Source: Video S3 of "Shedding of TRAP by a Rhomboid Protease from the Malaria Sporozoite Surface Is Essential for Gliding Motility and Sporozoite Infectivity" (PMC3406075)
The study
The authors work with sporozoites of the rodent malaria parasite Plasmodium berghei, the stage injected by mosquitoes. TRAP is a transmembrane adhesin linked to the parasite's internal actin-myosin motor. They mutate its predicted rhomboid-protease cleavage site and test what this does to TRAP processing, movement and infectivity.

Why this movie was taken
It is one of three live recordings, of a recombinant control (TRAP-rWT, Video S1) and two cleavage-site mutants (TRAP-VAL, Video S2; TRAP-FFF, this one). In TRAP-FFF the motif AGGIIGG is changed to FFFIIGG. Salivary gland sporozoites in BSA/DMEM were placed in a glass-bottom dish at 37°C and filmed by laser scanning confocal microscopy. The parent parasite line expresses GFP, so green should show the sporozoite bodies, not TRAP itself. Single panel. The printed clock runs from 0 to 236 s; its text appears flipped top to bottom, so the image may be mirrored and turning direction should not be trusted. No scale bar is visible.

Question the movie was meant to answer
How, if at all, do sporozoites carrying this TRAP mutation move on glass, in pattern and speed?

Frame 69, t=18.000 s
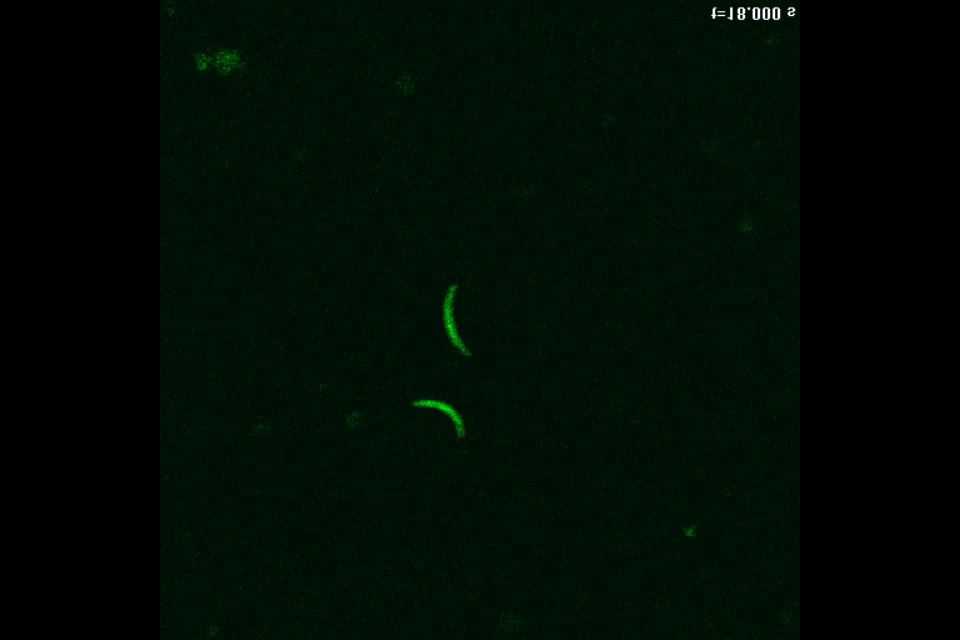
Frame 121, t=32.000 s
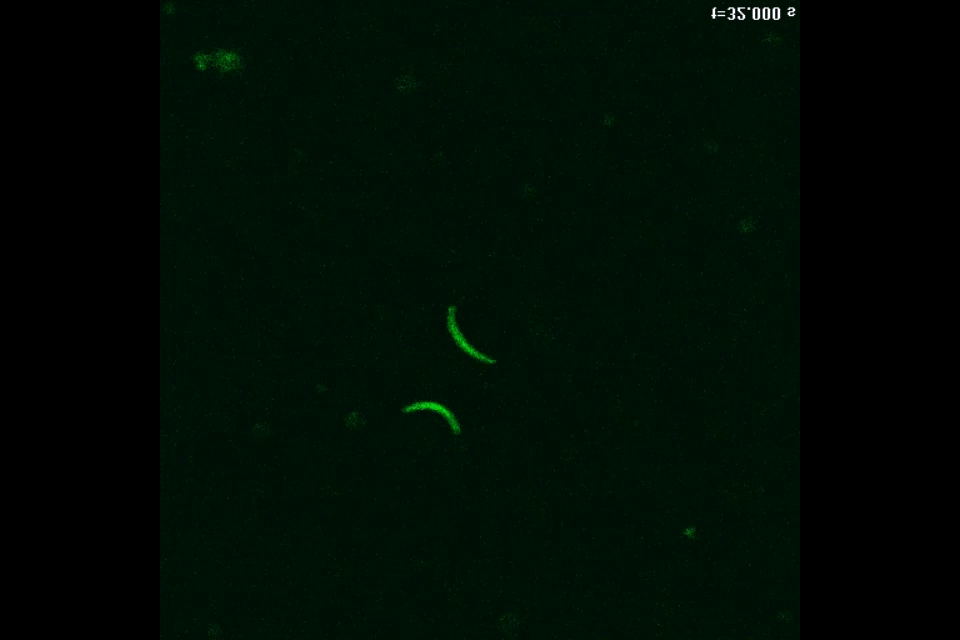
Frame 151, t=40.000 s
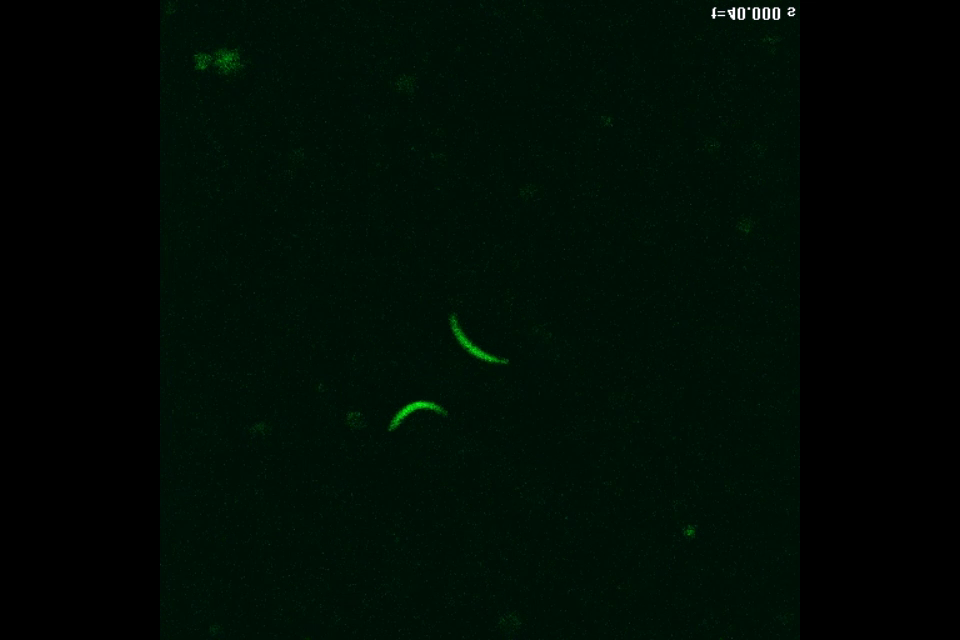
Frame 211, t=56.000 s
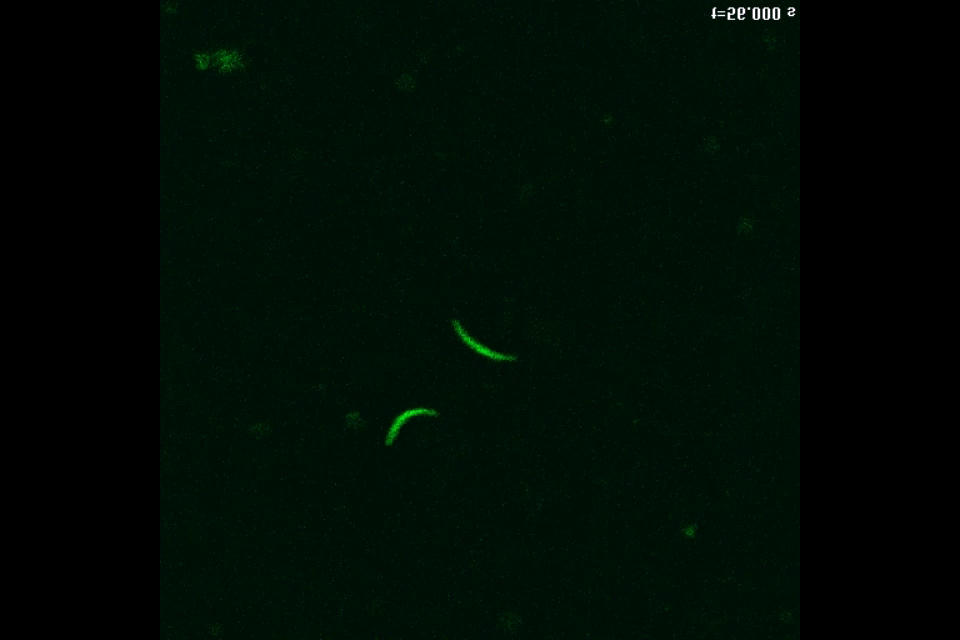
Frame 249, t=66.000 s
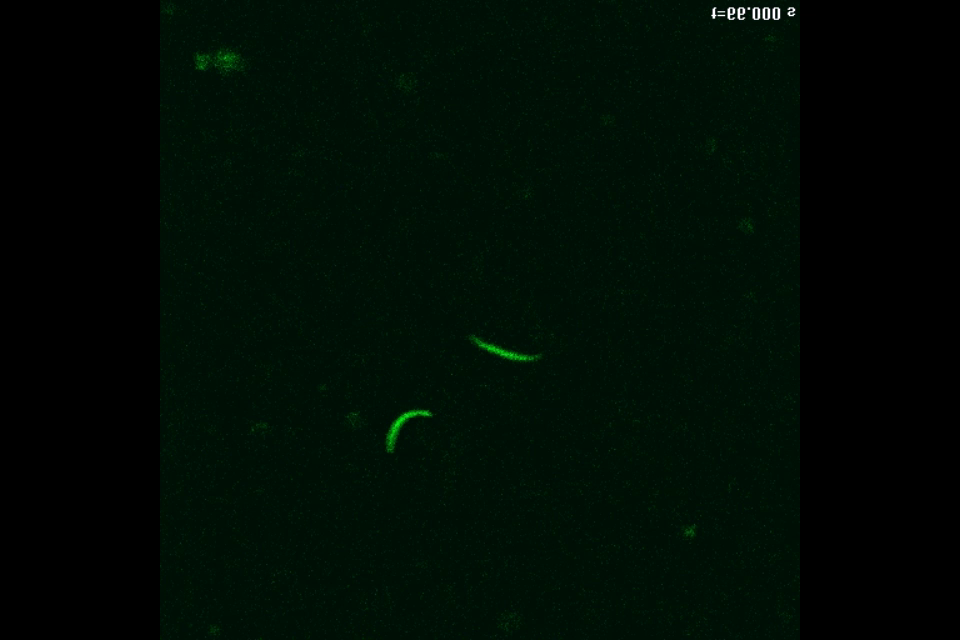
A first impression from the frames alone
Slow and fast stretches swap places between laps, so the brake travels with the parasite and is not in the glass. Seen in frames: the lower parasite takes about 54 s (12 to 66 s) to turn from heading sideways to heading down the side of its loop. On the second pass it makes a similar turn in roughly 10-12 s (194 to about 204-206 s), including its fastest run. The next sector reverses: it is quick at 66-94 s but nearly stalls at 214-236 s. The second track lies only about a fifth to two fifths of a body length from the first, and the body overlaps or crosses the old path. Inference: sticky glass patches, or material left on the first lap, do not set the speed. An internal state probably does, such as adhesin load, secretion or motor engagement. Gliding sporozoites are known to leave trails of surface protein. If this mutant left one, it did not slow the second pass and may even have eased it.

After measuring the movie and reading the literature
Stalling malaria parasite never re-tested its sticky spot
One mutant malaria parasite rushed through headings where it had crawled a lap earlier, but its second lap ran beside the first and missed the main stalling ground, so the movie cannot tell whether the brake is inside the parasite or on the glass.

What could not be tested comes first. The movie has one mutant parasite with a second lap, half a lap long; its main stall ground was not re-entered; nothing marks TRAP, adhesion or trail. So the claim that the brake travels with the parasite is undecided.

Sporozoites glide by pulling gripped TRAP backwards and letting go. TRAP-FFF sheds little TRAP and keeps more on its surface (Fig. 2). In 1 of 1 two-lap FFF parasite the speed change is real. Turning from 148 to 239 degrees took 49 s on lap 1 and 10.6 s on lap 2; 246 to 291 degrees took 13.5 s, then 24.7 s. A second measure agrees in direction and roughly in size. Over 11 heading bins the anticorrelation is not significant (p 0.17).

Heading is not ground. At matched headings the lanes lie 18-36 px apart, two to four body widths. The second pass never overlapped the 36-64 s stall ground, and touched the 10-30 s ground by at most 0.31. So 'slow ground became fast' was hardly tested. The other half was tested partly: ground held by the slow parasite at 206-236 s had been crossed at about 72-88 s, mostly at 2.8-3.6 deg/s. Only 0.1-0.39 of the earlier body shared it, and at 88 s turning was just 0.2 deg/s.

Did its own trail slow it? Slowing at 202-204 s coincided with overlap rising from 0.33 to 0.52, but the correlation is matched by 5 of 21 circular shifts. One rWT parasite retraced its path, overlap up to 0.99, without slowing (7.9 against 7.4 deg/s); it sheds TRAP normally, so it cannot rule out a mutant effect. In the 110-168 s stall the front half lay on mostly new ground, though the rear half often did not. That old trail eased the pass is contradicted.

Other movies: one VAL parasite made about one net turn; one rWT parasite showed no place-locked speed (rho 0.09) and was steadier (CV 0.33 against 0.77).

The paper already reports staccato gliding with sticking and disengaging; its speed plot averages ten parasites. Its 'one body length' steps are not matched here: bursts ran about 0.3, 1.1 and 1.9 lengths. Related papers report adhesion cycles and limping, and higher traction at lower speed.

I favour ordinary irregular stick-release (65%), a description; whether its timing is internal is about even. Deciding needs many multi-lap mutant tracks with stained trails, scored by true overlap.

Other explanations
1. Local sticky patches on the glass, narrower than the lane spacing. For: main stall ground never re-entered (overlap 0), 10-30 s ground only touched, at most 0.31. Against: ground crossed mostly fast at 72-88 s held a slow parasite later, though only 0.1-0.39 of the body was shared; 1 rWT parasite shows no place-locked pattern. 17%.
2. Material left on lap 1 slows this mutant. For: turning falls from 10.1 to 3.7 deg/s as overlap rises from 0.33 to 0.52 (202-204 s); mutants leave CSP or TRAP trails. Against: one event, shift test 0.24; still 5-10 deg/s at overlap 0.28-0.39 (192-198 s); 1 of 1 rWT parasite retraces up to 0.99 without slowing. But rWT sheds TRAP differently (Fig. 2C), so this control does not exclude a mutant-only effect. 13%.
3. Old trail eases the pass (first reader's aside). Fastest step, 200 s, had 0.11 overlap; the most overlapped stretch was slow. 3%.
4. Timing, drift or common disturbance. Drift is negligible, dwells far exceed 2 s; the two parasites' rates correlate only weakly (rho 0.23, 10% of shifts as high). 2%.

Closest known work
Nearest: PMC3406075 (opened): same movie, stop-and-go gliding with TRAP retention as proposed cause. What is left as new: per-lap dwell times for one parasite and the finding that its lanes barely test the substrate question.
PMC12583564 (opened, passages): CSP repeat mutants; adhesion cycles of slow site formation and fast movement in instantaneous speed plots; different mutant, no retraced-ground test in passages read.
PMC5438254 (opened, passages): LIMP::GFP sporozoites limp with staccato, slower gliding; different protein.
PMC12884444 (opened, passages): traction force rises as sporozoite speed falls; no trail test in passages read.
Munter 2009 known only as cited by these papers, not opened.

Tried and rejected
Lap anticorrelation as a rule: rho -0.45, p 0.17. Old track slows movement: nominal p 0.0002 does not survive circular shifts, 5 of 21; rWT rho -0.17, 8 of 22 shifts. Old track eases movement: contradicted by overlap. Synchrony of the two parasites: not significant. Dwell per shared pixel rho -0.27: pixels are not independent, p not used; median lap-2 dwell 14 s on shared and 8 s on unshared pixels, same single event. First VAL tracker caught the wrong cell, replaced; a second rWT tracker failed, cleaned first tracker used.

